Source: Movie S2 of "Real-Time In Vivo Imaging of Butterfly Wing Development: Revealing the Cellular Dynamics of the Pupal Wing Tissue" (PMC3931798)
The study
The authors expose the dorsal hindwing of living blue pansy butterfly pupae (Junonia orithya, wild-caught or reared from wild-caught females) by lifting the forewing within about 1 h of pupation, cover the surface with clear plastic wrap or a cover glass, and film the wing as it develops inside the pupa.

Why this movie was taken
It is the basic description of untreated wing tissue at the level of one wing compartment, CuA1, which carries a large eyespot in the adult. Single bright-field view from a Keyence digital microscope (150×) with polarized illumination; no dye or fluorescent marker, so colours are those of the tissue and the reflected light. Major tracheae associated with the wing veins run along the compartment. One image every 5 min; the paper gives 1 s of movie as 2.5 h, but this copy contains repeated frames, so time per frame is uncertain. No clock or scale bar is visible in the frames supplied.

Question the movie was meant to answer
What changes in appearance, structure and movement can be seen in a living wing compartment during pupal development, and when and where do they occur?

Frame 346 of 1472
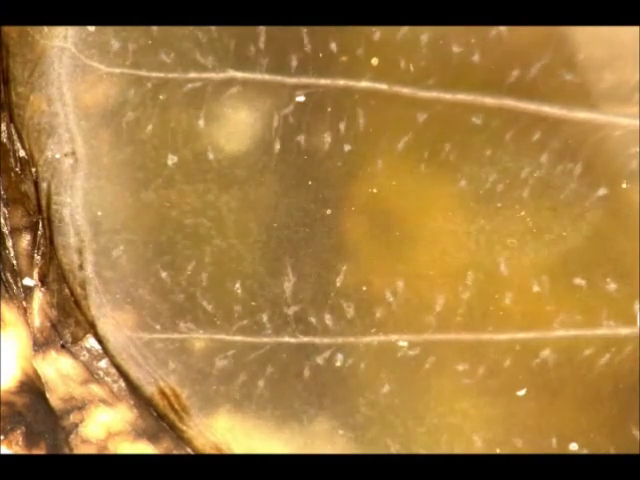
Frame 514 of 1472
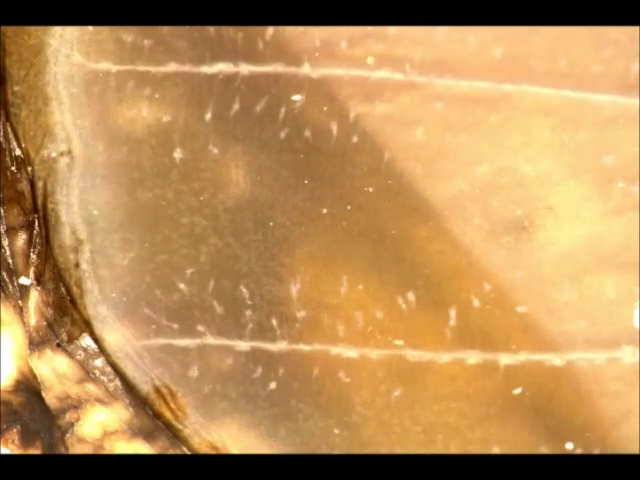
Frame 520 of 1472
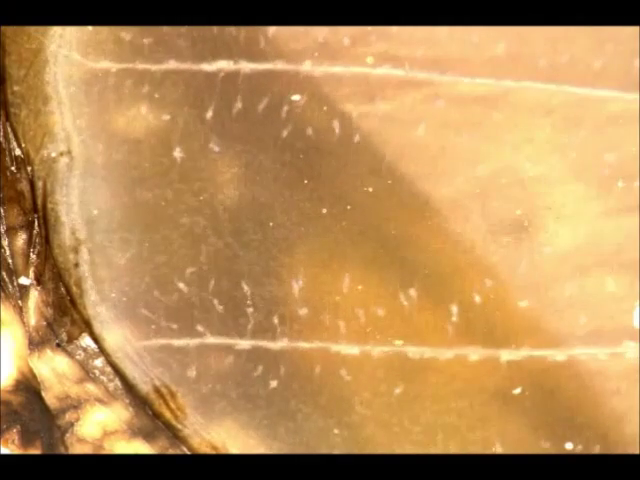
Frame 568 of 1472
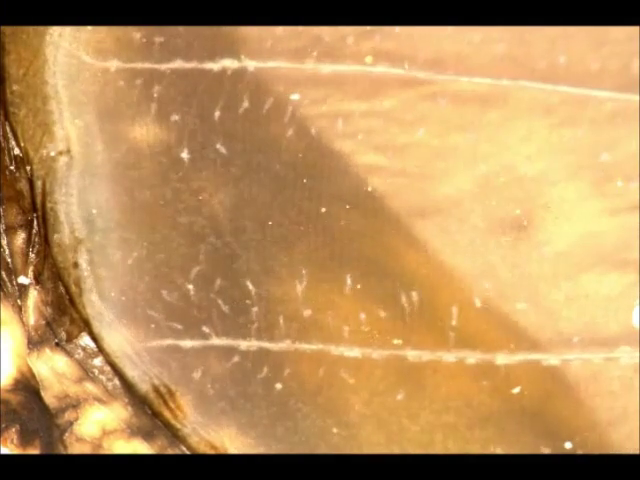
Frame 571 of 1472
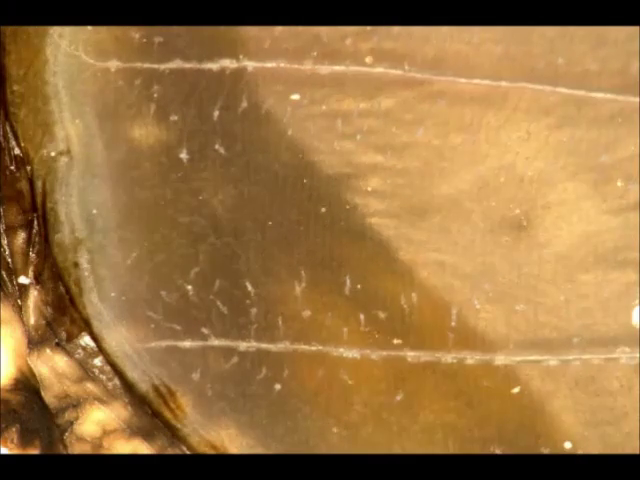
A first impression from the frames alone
Each contraction pulse pulls the lower sheet back, and the sheet then settles farther distally, like a ratchet. Seen in frames: the tracheae draw together briefly and recover within about three frames. The sharp oblique edge of the pale lower sheet retreats with each pulse and often comes to rest beyond its earlier position. By frame 853 it has crossed most of the compartment. Also seen: slow creep of the edge continues at 853-916, after clear pulses stop, so pulses are not strictly required. Known: slow pupal wing contractions and distal expansion of a ventral layer are reported in other butterflies (PMC6237780). Inference: the pulses may free or stretch a lower layer that expands by itself, so each pulse lets it slip forward. Net advance per pulse against advance between pulses is not given in the background.

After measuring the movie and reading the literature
Wing-layer front retreats with pulses; ratchet unproven
In one living butterfly pupa, slow contractions briefly push back a pale front where the two wing layers probably meet, and the front then returns and moves outward overall, but the tests disagree on whether the contractions drive it forward.

The test that a ratchet needs most, advance near pulses against advance in quiet time, came out against it. A second, later test leans the other way. Tests of cause cannot be run here, and there is one animal.

About two days after pupation a pale, sharp-edged zone spreads from the wing base towards the margin. The source paper marks this edge in the same movie (Figure 2b), calls it a possible front where dorsal and ventral epithelia come together, and says it moved 'together with the contraction pulses'.

The retreat is real. When pulses are marked only by the two tracheae drawing closer, the front goes back at 7 of 7 (frames 502-697). Marked by tissue decorrelation, it is 10 of 14, with some mistimed or weak pulses. The tracheae narrow 4-25 px in those seven and no more than 3 px in 18 quiet samples. At three pulses where tissue shift could be compared, tissue moved 10-18 px and the front 49-58 px, and the uncovered area turned see-through again.

Some cycles look just like a ratchet: the front rests at 285 px, is pulled back at 604, rests at 256, is pulled back at 619 and rests at 227. But five of ten cycles give nearly all the gain. In quiet samples the front advances 1.15 px/frame against 1.22 overall, and the last interval before a pulse has 22% of the advance in 23% of the time. Shifted pulse times do as well as real ones.

On the other side, the 7 cycles with measurable narrowing advance 18.2 px, the other 8 only 6.8 px (p=0.043, uncorrected and post hoc). Even so, the strongest narrowing (517) gains 4.5 px, the 532 cycle gains 30.5 px with none, and 697 gains 4 px. The front also slows late in the movie as pulses weaken, which could produce the link without cause. A step at 568-571 falls on an exposure break and was left out.

Frames are 15 min apart and pulses last 10-20 min, so pulse-timed gain is neither shown nor excluded. None of the five other movies has a front to track.

By inference, this is a contact front that pulses briefly reopen and that closes largely at its own pace. Two textures behind it stay put, which argues against a sheet sliding outward unless they are dorsal. Later papers describe independent ventral movement alongside contractions (PMC6237780; PMC8320941). What is new is small: a measured, reversible retreat in one animal, and a mixed first test of the ratchet.

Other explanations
1. Pulses drive or permit the advance, as the reader proposed (about 22%). For: flat rests (256 to 256 px at 613-616; 226/226/227 at 625-631); 7 narrowing cycles carry about 70% of the advance in 15 cycles. Against: tests (a) and (b); cycles 517, 532 and 697; the association may only reflect stronger pulses occurring while the front was faster.

2. Ventral epithelium sliding or growing distally (about 25% for what the edge is; not exclusive of 1). For: PMC6237780 and PMC8320941 describe independent ventral movement and coalescence. Against simple sliding: fixed textures, if any belong to the ventral layer.

3. Hemolymph surge inflating the wing, with contraction as the result (about 15% as pulse cause). For: retreat, defocus, fore- and hindwing synchrony. Against: authors judge heart and accessory pumps too fast. Untested.

4. Optical artefact alone (under 5%). Exposure changes exist, but the retreat coincides with tracheal narrowing at 7 of 7.

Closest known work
Nearest: PMC3931798 (opened), same movie, same front, direction and association with pulses. Left as new: the reversible retreat at each well-marked pulse and a mixed, mostly negative first test of ratcheting. PMC6237780 (opened in passages): ventral hindwing epithelium moves to the periphery, accompanied by slow contractions; expansion 'likely in concert' with them; no per-pulse tracking in passages read. PMC8320941 (opened in passages): Zizeeria epithelia shrink, expand and coalesce independently, contractions timed, more analysis called for; no retreating front in passages read. PMC10897427 (not opened, search result only): links between Drosophila wing layers.

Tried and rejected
Smoothed (Viterbi) tracking flattened spikes and was not used for the main tests; a check used it and was also negative. Raw tracking jumps to other edges before about 500 and was not used there. The three-line median misses the 502 retreat because line 2 jumps at 502-508; single lines 0 and 1 show 28-29 px. Decorrelation pulse times miss or shift weak pulses (682 for 685). Pulses at 565, 580 and 685 were added from the edge and are not independent. First tracheal tracking failed and was redone; x=350 and 420 are noisier (errors of 36 and 70 px at 697, 709). No front found in S1, S3-S6.

